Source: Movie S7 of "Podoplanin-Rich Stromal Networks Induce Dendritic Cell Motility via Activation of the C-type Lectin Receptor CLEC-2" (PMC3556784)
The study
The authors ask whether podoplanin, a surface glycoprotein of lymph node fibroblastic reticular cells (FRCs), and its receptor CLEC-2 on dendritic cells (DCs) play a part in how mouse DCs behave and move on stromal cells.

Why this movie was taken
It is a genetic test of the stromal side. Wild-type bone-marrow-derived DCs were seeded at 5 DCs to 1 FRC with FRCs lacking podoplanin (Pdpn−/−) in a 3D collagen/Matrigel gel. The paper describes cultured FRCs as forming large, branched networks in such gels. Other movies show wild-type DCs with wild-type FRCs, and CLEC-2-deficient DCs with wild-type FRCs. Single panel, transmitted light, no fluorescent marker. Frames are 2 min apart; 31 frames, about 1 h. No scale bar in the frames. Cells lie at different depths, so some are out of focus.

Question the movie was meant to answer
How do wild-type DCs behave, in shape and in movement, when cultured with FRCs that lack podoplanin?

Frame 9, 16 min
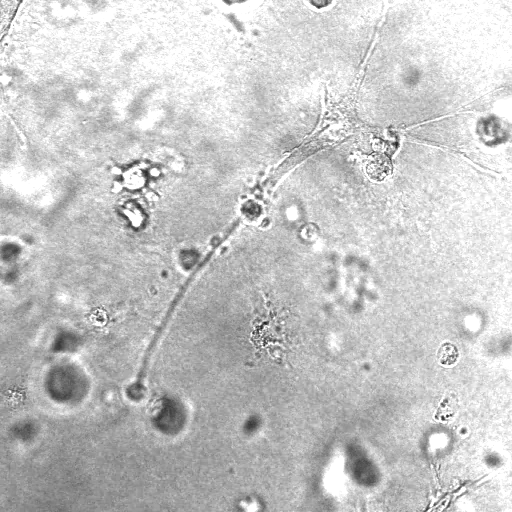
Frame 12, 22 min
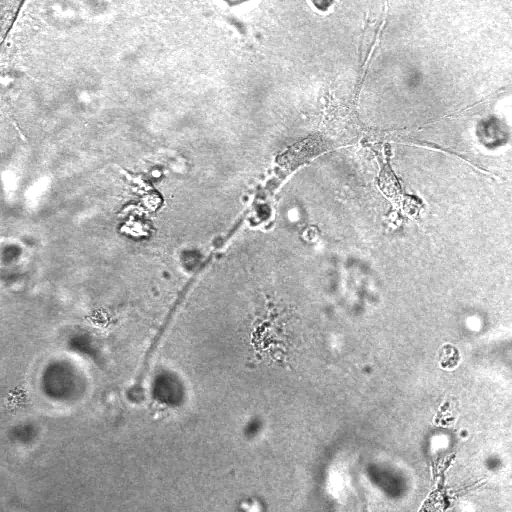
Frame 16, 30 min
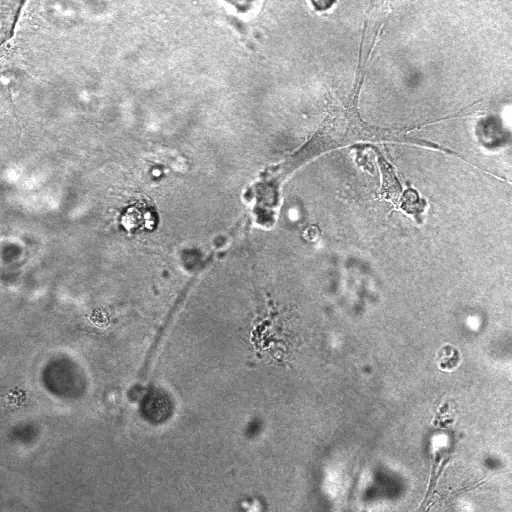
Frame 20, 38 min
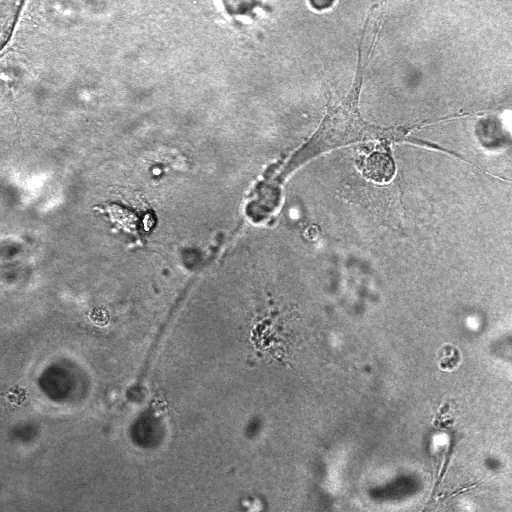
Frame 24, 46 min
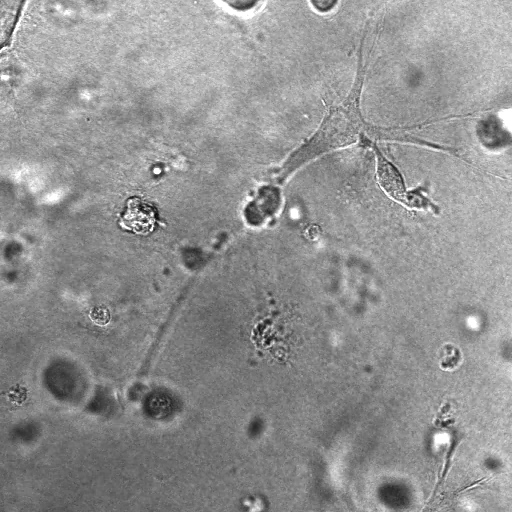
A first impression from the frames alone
A DC moves its body out and back along a stalk anchored at what looks like one fixed site on a podoplanin-null FRC. Frames: at 22-24 min the cell is a spindle with two competing fronts. By 26-28 min most of its body is a round mass at the far end of a thin stalk that still reaches the FRC. At 30 min there is mass at both ends. By 32-38 min the body is back against the FRC, and by 44-46 min it is a tethered spindle again at about the same FRC site. The frames labelled 4-6 min, probably later in real time, show the body off the FRC edge again. Known: migrating DCs normally need rear release and can move by contractility. Inference: here the rear grip may outlast several fronts, so the cell body shuttles instead of migrating. That separates loss of spreading on the FRC from loss of adhesion: without podoplanin, adhesion at one spot can persist while spreading along the FRC does not. Against this, only one cell shows it and it could be two overlapping cells at 30 min.

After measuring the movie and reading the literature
Tethered immune cell moves out and back
One dendritic cell (1 of 1 that could be followed in this way) beside a support cell lacking podoplanin stretched away and came back twice, but its contact point shifted, and the authors had already drawn this zig-zag path.

What could not be tested comes first. There is one cell, one podoplanin-null movie, no label and no inhibitor, so neither the cause nor the frequency of the behaviour can be measured here. Two parts of the first reader's claim came out badly: the anchor is not one fixed site, and the stalk is not special to the mutant.

The motion itself is real. The cell's centroid along the stalk axis goes from 3.9 to 23.4 um, back to 5.9, out to 17.0, back to 7.3, and, after a small move, out from 5.4 to 16.9 um at the end (scale from Fig 6F). Four thresholds agree. Static objects move 1-2 um and a blurred group 4.2 um, so three outward moves count, two of them complete, and the 4.5 um move does not. Frames 1-4 are the end of the recording, so the third move has no recorded return. The image at 30 min looks like one body with a lobe.

The stalk base shifts by about 9 um, several contacts are remade between excursions, and in the last two frames the thick stalk is gone. It is a revisited neighbourhood.

In wild-type Movie S5, one DC starts on a similar stalk, then spreads and leaves along the FRC. CLEC-2-deficient DCs stay rounded. Repeated shuttling was seen in none of four other movies, by eye. One cell against one cell suggests, but does not show, that the step from contact to spreading is what fails. Tracks that reverse along the FRC also occur with podoplanin present (Fig 6Dii; Fig S4F).

The best reading is that this DC attaches and protrudes but does not spread, so its outward moves end in return. That contractility pulls it back, or that podoplanin is responsible, is untested in this cell. Rivals are ordinary probing, and a faint guiding strand, for which my tests were null or not discriminating.

The paper has most of this. Fig 6Fi shows this cell and Fig 6Fii draws its zig-zag with strokes of about 24 um; the title of Fig 6 separates migration from attachment, and the text says podoplanin is needed for spreading. Fig S4I supports the knockout, and Fig S4E-G tests ICAM-1. The nearest other paper opened, on microtubule-Lfc control in DCs, concerns perturbed DCs without FRCs. What is left as new is the description of a stalk and a shifting contact zone in one cell.

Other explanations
(1) Ordinary unproductive DC probing, unrelated to podoplanin: about 25%. For: wild-type S5 stalk, reversing tracks with podoplanin present, the untreated S3 cell protrudes and stays. Against: the population shift in Fig 6Fiii. (2) Movement up and down a pre-existing fine strand: about 10%. For: a faint line from the FRC edge to about (405,232) in averages, and the last move follows it. Against: the first excursion leaves it; the path test was null and the ridge test no better than its control strip. (3) Two overlapping cells: about 4%. (4) Drift, focus or frame order artefact: about 1% (tracking controls 1-4 um against 11-20 um).

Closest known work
Nearest: PMC3556784 itself (opened): same cell, path drawn, loss of spreading and migration without loss of attachment stated. Left as new: only the description of a stalk and of a shifting contact zone in one cell. PMC7265309 (opened): DCs lacking Lfc, or with microtubules or ROCK inhibited, do not resolve competing protrusions, and Lfc loss or nocodazole impairs de-adhesion; same theme, but the DC is perturbed, no FRC or podoplanin, and no out-and-back shuttling in the passages read. PMC4848558 (opened by keyword): Rho and retraction in monocytes and macrophages; no stromal anchor. Abstract only: PMC10431918, PMC3656870, PMC9395190, PMC8325952. My eight searches (nine queries in all) gave no report of a DC shuttling on a podoplanin-null FRC; a limited search of titles and abstracts.

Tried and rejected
Automatic contact-site peaks: not discriminating, listed contacts even in f3-4. Strand line-profile: null. Strand ridge: control strip reproduced as well. Registration on the FRC edge: poor scores, static debris used. Fourth outward move (f28-30, 4.5 um): within the range of the blurred control group. Other DCs in the field: the left one not visibly FRC-anchored, the lower one out of focus, so neither is a second example. Provisional scale 0.446 um/px replaced by about 0.37.

